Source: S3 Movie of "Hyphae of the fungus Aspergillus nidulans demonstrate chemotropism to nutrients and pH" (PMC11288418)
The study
The authors grow hyphae in a Y-shaped device in which two media flow side by side without mixing, and ask how carbon sources, nitrogen sources and pH affect where hyphae grow and in which direction.

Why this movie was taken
It is the ammonium test. The upper layer is minimal medium with 7 mM NH4Cl (label "+ NH4Cl"); the lower layer has no nitrogen source (label "- N"). The pH of the two layers was adjusted to remove pH effects. Spores were trapped at the 5-µm channels on the left; the main channel, 100 µm wide, leads right to the outlet. No mutation is named for this movie, so presumably a wild-type strain. Greyscale transmitted-light images at 30°C, every 30 min, total 16 h; printed clock in h:min. The sequence is given without and then with tracking: each coloured track follows one hyphal tip, and the horizontal line marks the border between layers. Scale bar 100 µm.

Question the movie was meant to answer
Does ammonium in one layer affect where hyphae grow and the direction their tips take near the border?

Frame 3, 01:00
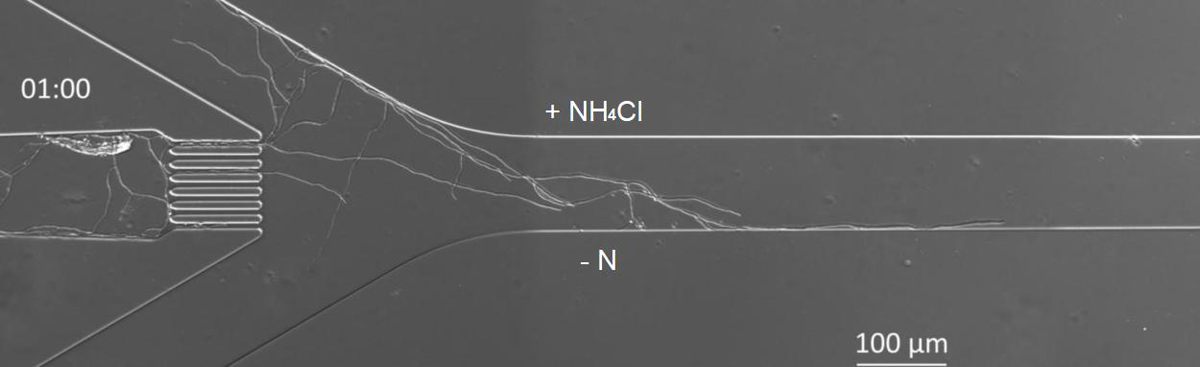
Each *Aspergillus nidulans* hypha is a tubular cell that elongates only at its tip. Microtubule motors carry vesicles of wall-building enzymes forward, the vesicles gather at the Spitzenkörper, and actin-dependent delivery releases them at the apex; shifting that delivery point steers the hypha. Branches create new tips, while cytoplasm shared through septal pores lets older compartments feed the front. Ammonium, a preferred nitrogen source, enters through transporters and supplies glutamate and glutamine for protein and nucleotide synthesis. With pH adjusted in both layers, the experiment asks whether ammonium sets where biomass accumulates, which way tips turn, or both.

The colony is already established: hyphae have passed through the 5-µm channels, branched, and spread mainly into the ammonium-fed inlet arm, leaving the nitrogen-free arm nearly empty. In the main channel the pattern differs. Several hyphae slant from the ammonium side toward the nitrogen-free wall, and the leader has followed that wall to roughly 840 µm beyond the channel exits, its newest stretch angled a few microns off it, while the ammonium half ahead is empty. These tips are probably sustained by nitrogen absorbed farther back or by reserves. A single frame cannot show whether they steered away from ammonium, simply kept their heading until the wall guided them, or were deflected by flow.

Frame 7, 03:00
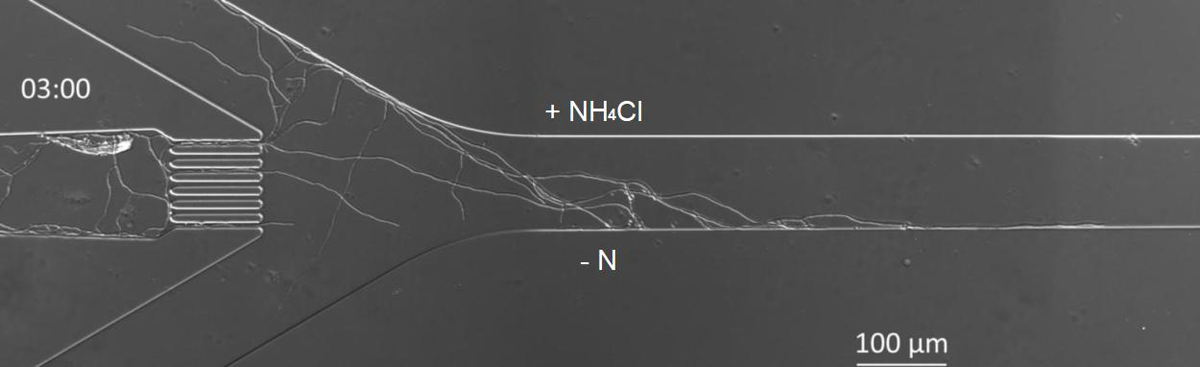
Tips keep extending into nitrogen-free medium, so lack of external ammonium at the apex does not stop growth on this timescale. The leader gains roughly 110 µm in two hours (about 0.9 µm/min), consistent with wall-building material and assimilated nitrogen arriving from behind, although internal reserves could also suffice. Two hyphae that were slanting across the main channel reach the nitrogen-free wall, one at the junction elongates into the nitrogen-free side, and a new tip emerges there from the lowest channel.

The leader's path is not pure steering. At 01:30 it was growing slightly away from the wall, yet by 02:00 that finished length lies flat while a stretch behind it rises from about 6 to 13 µm off the wall. Tip growth cannot move completed wall, so the hypha was repositioned. A short side branch now spans the gap at the upstream end of this bow, so a branch growing against the wall may have levered its parent up, though flow or strain could do the same. Flow does not set every heading, however: in the ammonium arm, a tip grows about 55 µm upstream. Avoidance of ammonium remains unproven.

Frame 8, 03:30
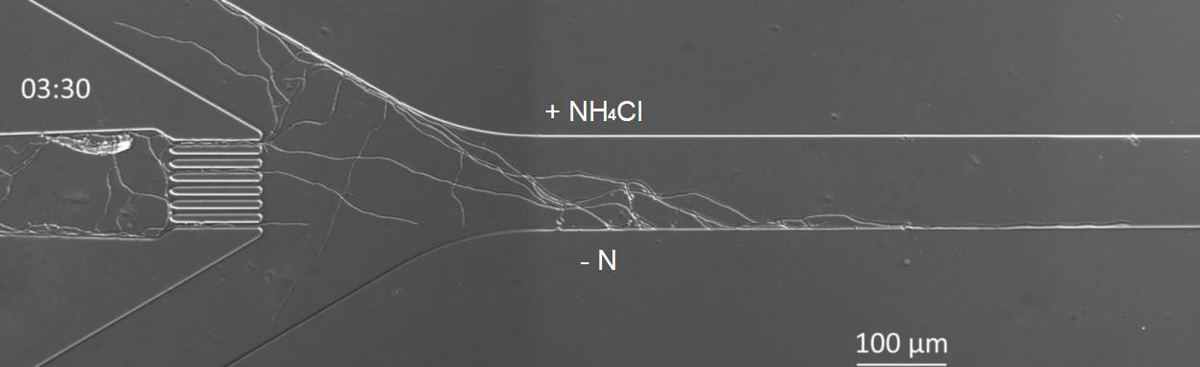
Several tips keep extending together rather than the colony switching its growth to one layer. The leader adds about 25-30 µm along the nitrogen-free wall, roughly 1 µm/min, so it shows no sign of nitrogen starvation slowing it. The junction hypha and the tip from the lowest channel each add about 20 µm without turning toward ammonium, while the upstream-growing tip in the ammonium arm adds about 15 µm. External ammonium is therefore not setting extension rate tip by tip, as expected if older compartments or reserves supply these apices.

One short side branch near the channel entrance behaves differently. It was a plain tube pointing to the nitrogen-free wall; now a rounded, refractile body about 7 µm across sits near its former apex, with another at the wall. The tip has probably swollen or burst and lost cytoplasm, although trapped material could look similar. One such event cannot be blamed on nitrogen lack, since neighbouring tips remain intact.

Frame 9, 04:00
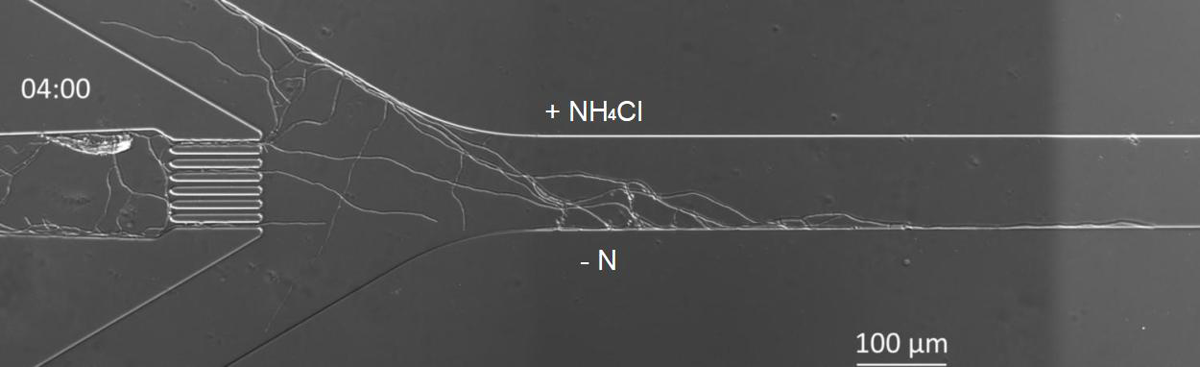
The leading tip corrects its heading and returns to the nitrogen-free wall while extending at an unchanged pace. At 03:30 its apex stood slightly off the wall; the new 25 µm or so (about 0.9 µm/min) slopes back until the tip touches it. The older bend stays at nearly the same place along the channel, bowed about 3 µm farther out, so most of this return is new growth rather than the repositioning seen earlier. Vesicle delivery at the apex has probably shifted toward the wall side, although flow pressing on the flexible tip could give the same path. The wider bow may mean that the tip pushes against the wall and bends the tube behind it.

The junction hypha adds about 20 µm. It looks flatter along the channel, but only because 8-10 µm of passive lift has carried its finished front toward the border; the new growth itself still slants toward the nitrogen-free wall. The lowest-channel tip adds a little less, nearly straight. The upstream tip in ammonium gains about 15 µm. Tips without external nitrogen still keep pace, and none clearly turns toward ammonium.

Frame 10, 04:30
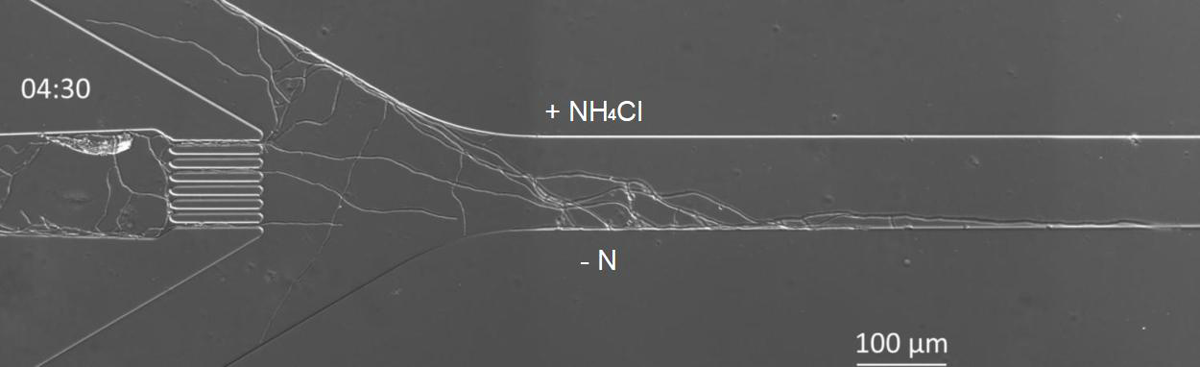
The leading hypha keeps building new tube along the nitrogen-free wall while part of its finished length shifts sideways. Its tip is blurred against the wall but has advanced roughly 20-25 µm, close to its earlier pace, so starvation is not yet visible. Behind it, over perhaps 150 µm, tube that lay flat at 04:00 now stands up to about 10 µm off the wall. Finished wall cannot re-steer. A side branch now spans this gap near its upstream end, so the parent was probably lifted by the branch growing against the wall, although flow or compression from the advancing tip could add to it. The shift toward the ammonium side is therefore not evidence of attraction.

The junction hypha adds about 23 µm, still slanting gently toward the nitrogen-free wall as its older tube drifts the other way, and closes on the hypha crossing its path. The lowest-channel tip gains about 20 µm and the upstream tip in ammonium about 15 µm. Near the branch that probably burst at 03:30, a new branch leaves the same parent toward the wall, so that hypha is still able to make tips. No tip clearly turns at the border, and the ammonium half downstream remains uncolonised, although ammonium is plainly available there.

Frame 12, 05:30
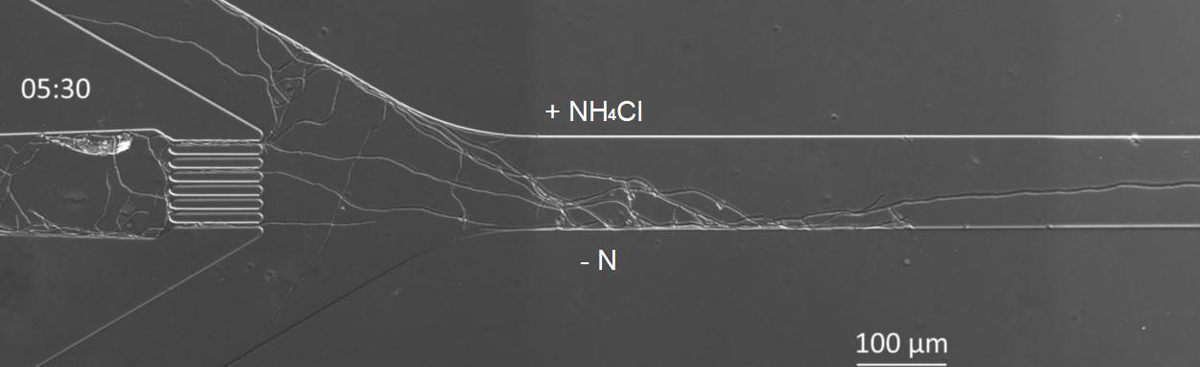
The leading hypha has come off the nitrogen-free wall as finished tube, without steering toward ammonium. By 05:00, length that had lain against the wall stood about 30-35 µm off it, and by 05:30 the tube reaches nearly mid-channel, close to the presumed border. Apical growth cannot move completed wall, so flow or release of compression probably swung it, and the lift at 04:30 now looks like the start. A side branch spanning the gap to the wall may have helped prop it up. The leader's tip has left view, so its rate and heading are unknown, but its older compartments may now sit nearer ammonium.

A short free tip beside the leader's base gains roughly 15-20 µm toward the ammonium half, the first clear such heading here, but one tip proves no attraction. The junction hypha passes the crossing hypha and nears the nitrogen-free wall, and the lowest-channel tip keeps about 20 µm per half hour, so tips without external nitrogen still grow. The upstream tip reaches its arm's wall.

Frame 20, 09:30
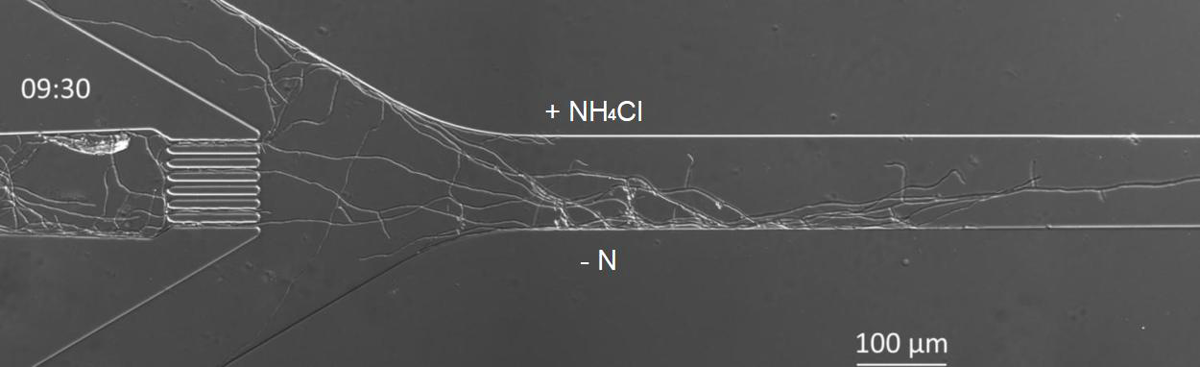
The colony now puts new tips into the ammonium half of the main channel, mostly by branching rather than by older tips turning. From about 06:00, short side branches rise from the mesh and from the displaced leader. By 09:30 several have passed the presumed border by roughly 20-30 µm, and other hyphae follow the ammonium-side wall at the channel entrance.

Each branch needs a new site of polarised secretion, which nitrogen from older compartments or local ammonium uptake could supply. Some headings suggest attraction, but side branches often leave at steep angles, and the leader's displacement brought parent tube closer to ammonium. Nor do the tips keep climbing: one bends along the channel, one from the leader turns back upstream against the flow, and one from the mesh hooks over and has stopped lengthening since 09:00.

Nitrogen-free growth persists: hyphae thicken the mat along that wall, and a tip extends upstream into that arm. In the spore chamber, new hyphae gain about 24 µm per half hour toward the channels, potential reinforcements.

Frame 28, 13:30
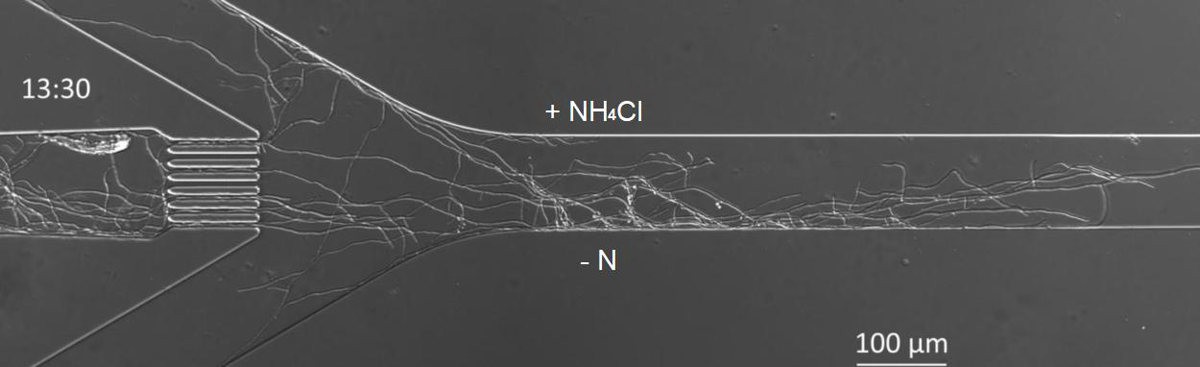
Tips are choosing headings largely independent of ammonium: several hyphae reach into the ammonium half, but they do not stay on course for its source. Beside the displaced leader, one follower tip rises to roughly 20 µm beyond mid-channel by 11:00, then turns back and meets the leader by 12:00. By 13:30, this tip or a companion it has bundled with has crossed to the nitrogen-free side. Contact guidance or flow could explain the return; a strong, sustained attraction would not.

Three side branches that had entered the ammonium half scarcely lengthen from about 10:00: the hooked one on the mesh, the leader's upstream-turning branch and the short straight one farther along. External ammonium alone therefore does not keep a tip growing; supply from the parent may have gone to other tips. The branch opposite the straight one reaches the nitrogen-free wall by 11:00 and then curls along it upstream. Another tip in the nitrogen-free half keeps adding about 25 µm per half hour, probably supplied from behind.

Hyphae also thicken near the lower channel exits, and new ones spread into the nitrogen-free arm. This weakens the 09:30 suggestion of attraction, though branching above the mesh continues.

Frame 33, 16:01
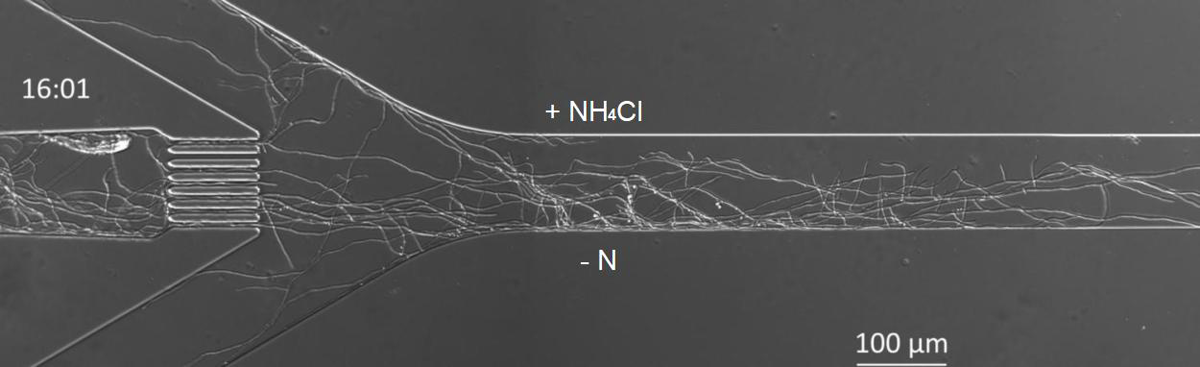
The colony ends without aligning to ammonium, as tips continue across both halves of the channel. The fastest tip followed downstream grows in nitrogen-free medium: it passes the leader's wall-touching branch, adds about 25-30 µm per half hour and reaches the nitrogen-free wall by 15:31. Two tips from the bundle near mid-channel gain only about 15 µm per half hour, both slanting away from ammonium, and a third levels along the channel. Local ammonium is therefore not setting pace; differences in vesicle or cytoplasm supply probably matter more. By 15:01 the bundle separates into distinct hyphae, confirming the companion suspected earlier.

Farther back, a tip that had entered the ammonium half extends along the channel, slopes back to mid-channel by 15:01 and passes it by 15:31, while new side branches rise into ammonium nearby. Hyphae also lengthen in the nitrogen-free arm, including a new one leaving a lower channel. By 16:01 hyphae cover about two and a half times as much of the nitrogen-free half as of the ammonium half. Branching thus spreads biomass both ways, consistent with shared internal nitrogen and no strong directional response, though reserves and flow are not excluded.

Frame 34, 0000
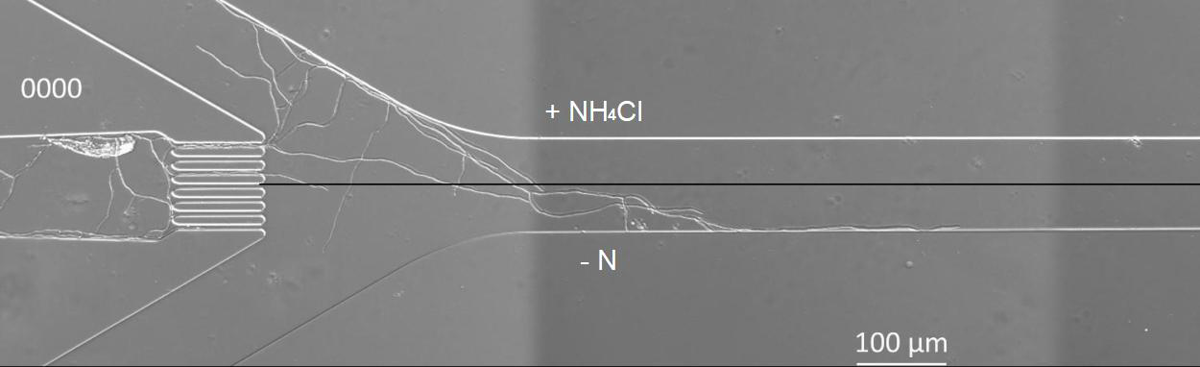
The colony has not retracted: the record returns to its start for tip tracking, so the missing hyphae are simply not yet grown. What is new is the marked border, running along mid-channel as earlier notes presumed. It shows that hyphae from the ammonium-fed arm, and one from an upper channel, had already crossed into nitrogen-free medium before recording began. The leader lies against that wall about 790 µm beyond the channel exits, while the ammonium half downstream is empty.

This starting bias matters: tips probably crossed by holding their heading or being carried by flow, with older compartments still able to absorb ammonium behind them. Later growth on the nitrogen-free side is thus partly inherited from position, and is not evidence of repulsion. The drawn line is also sharper than the chemistry, since ammonium diffuses across the interface as it travels downstream, so tips close to the border may still sense some. No tip track is visible yet.

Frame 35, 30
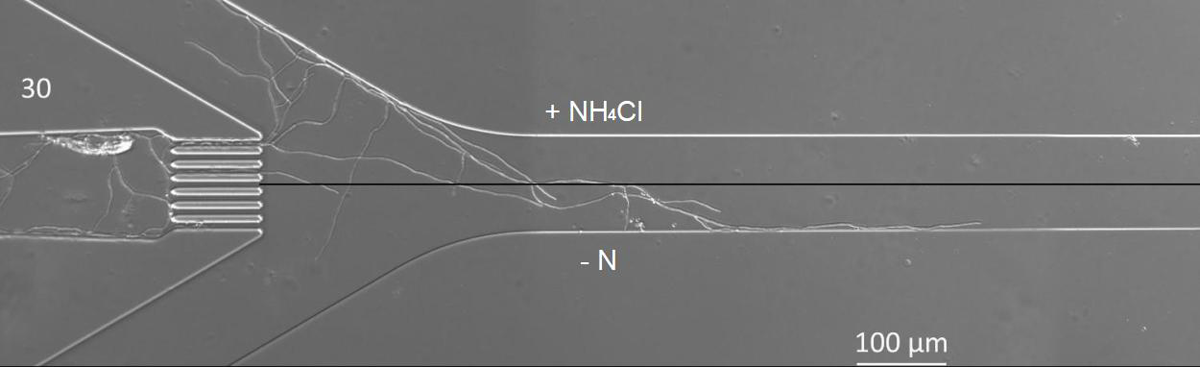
Tips near the border keep their headings, and three of them go deeper into nitrogen-free medium. A hypha from the ammonium-fed arm, just past the line at the start, adds about 20 µm and continues its slant away from ammonium. The hypha from an upper channel gains roughly 15 µm the same way, and the branch descending from the ammonium arm extends about 13 µm toward the nitrogen-free arm. The leader adds about 25 µm near the wall. Vesicle delivery at these apices evidently doesn't depend on local ammonium over half an hour; supply from older compartments or reserves probably sustains it. The upstream tip in ammonium gains only about 10 µm.

Finished tube moves too: part of the mesh at the channel entrance shifts roughly 10-14 µm toward the ammonium side and now lies at the border. Because completed wall can't re-steer, flow or strain is the likely cause, so position near the border is a poor guide to tip choice even this early.

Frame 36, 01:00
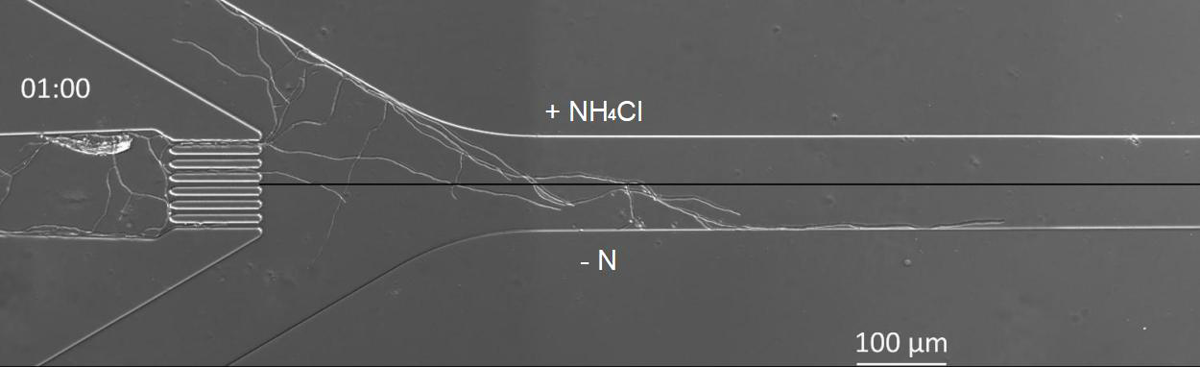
The tips on the nitrogen-free side keep extending at their earlier pace, and none turns back toward ammonium. The leader adds about 25 µm, edging a few microns off the wall; the tip trailing it adds roughly 20 µm, still slanting toward that wall, and the hypha that had just crossed at the start gains about 20 µm, also slanting away. The hypha from the upper channel adds about 15 µm and bends more steeply into nitrogen-free medium, just where it meets the descending branch. Contact has probably displaced its secretion site to one side of the apex, but flow from the ammonium arm could also press the tip that way, and one bend doesn't show repulsion. The upstream tip bathed in ammonium gains only about 15 µm, so local supply again fails to predict rate.

In the spore chamber, a short side branch lengthens by several microns, suggesting that older parts keep making new tips. The mesh displaced at 00:30 drifts a further few microns and now lies partly on the ammonium side. No tip tracks are drawn yet.

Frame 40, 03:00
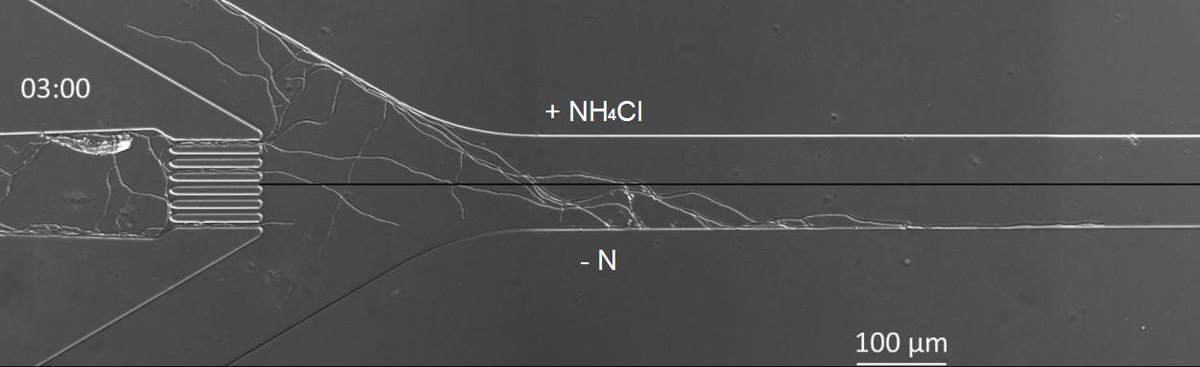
The leading hypha keeps building about 0.9 µm of tube per minute while its tip lies roughly 520 µm beyond where its parent hyphae meet the marked border. Any nitrogen absorbed from the ammonium layer must therefore travel that far forward through cytoplasm and septal pores. Otherwise internal stores, probably vacuolar amino acids or recycled protein, are supporting growth; in *A. niger*, apical compartments that kept growing after being cut off kept their rate even when nitrogen was limiting [PMC5519613].

The border line also clarifies the leader's excursion. At 01:30 its apex angled about 14 µm off the nitrogen-free wall, still some 35 µm short of the border, and by 02:00 the whole front lay flat again with a bow behind it, where a short side branch had bridged the gap to the wall. That is passive repositioning, not a crossing toward ammonium.

The tip trailing it reaches the same wall. The upper-channel hypha that steepened by 01:00 now slants more gently, which weakens the idea of sustained repulsion. The upstream tip in ammonium gains only about 55 µm in two hours. Downstream, the ammonium half stays empty.

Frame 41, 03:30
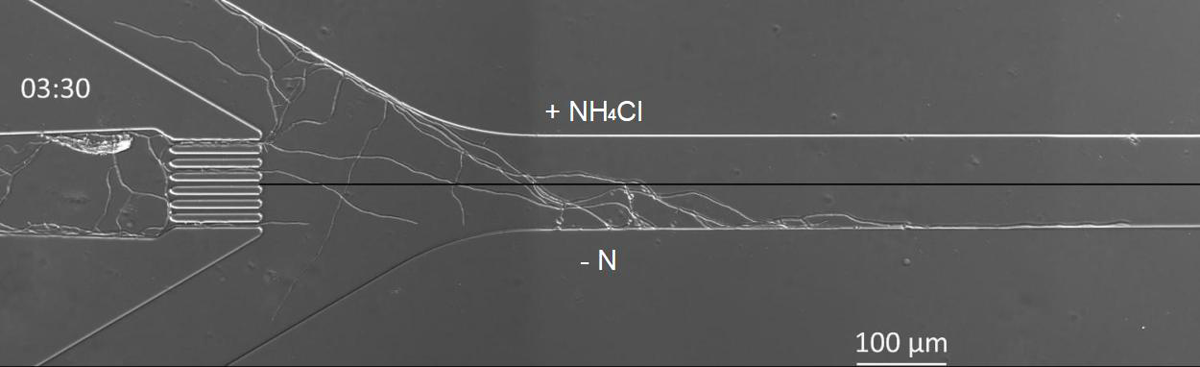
A short side branch in nitrogen-free medium appears to lose its apex, while its parent hypha and the neighbouring tips carry on. At 03:00 it was a smooth tube about 15 µm long. Now a thin, beaded strand joins the parent to a rounded body about 7 µm across, with another at the wall, which fits an apex that swelled or burst and leaked cytoplasm. A similar beaded strand with a round body already ran from the border to the wall some 80 µm downstream, so this may not be the only such failure. If both are failures, newly formed branches here may be fragile, but nitrogen lack, mechanical stress and trapped debris all remain possible. In *A. nidulans*, Woronin bodies plug septal pores after damage [PMC9882315], which could explain the intact parent.

The leader adds about 30 µm, and the upper-channel and lowest-channel tips roughly 20 µm each. The branch descending across the border farther upstream gains about 10 µm away from ammonium as it nears the nitrogen-free wall, so lack of ammonium at the apex again fails to predict rate or turning.

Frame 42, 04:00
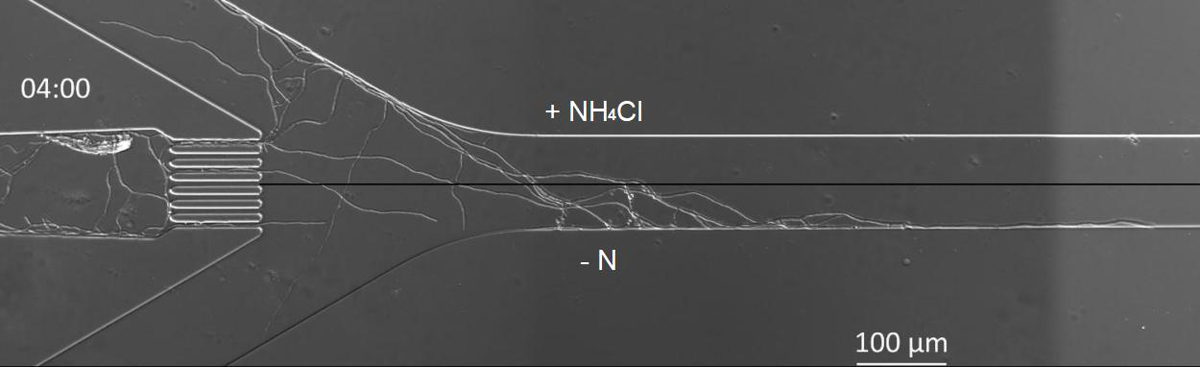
The leader extends at a steady pace while its newly built tube buckles slightly, which argues that its small swings relative to the border are mechanical. Its apex adds about 28 µm (0.9 µm/min) and slopes back to the nitrogen-free wall. The bend formed earlier keeps its place along the channel but now stands roughly 6 µm off the wall instead of 3. Growth at a tip pressed against the wall probably loads the tube behind it in compression, though flow could also lift it. The whole excursion stays some 40 µm short of the border.

The upper-channel hypha adds about 20 µm deep in nitrogen-free medium. Its front third has been lifted 8-10 µm toward the border as finished tube, which makes it look level, but the new growth still slants toward the nitrogen-free wall. Tube position and tip heading thus point opposite ways, and only the heading can report steering, which shows no attraction. The lowest-channel tip and the upstream tip in ammonium each gain about 16-18 µm, again similar on either side of the line. The suspected burst branch shows no clear regrowth.

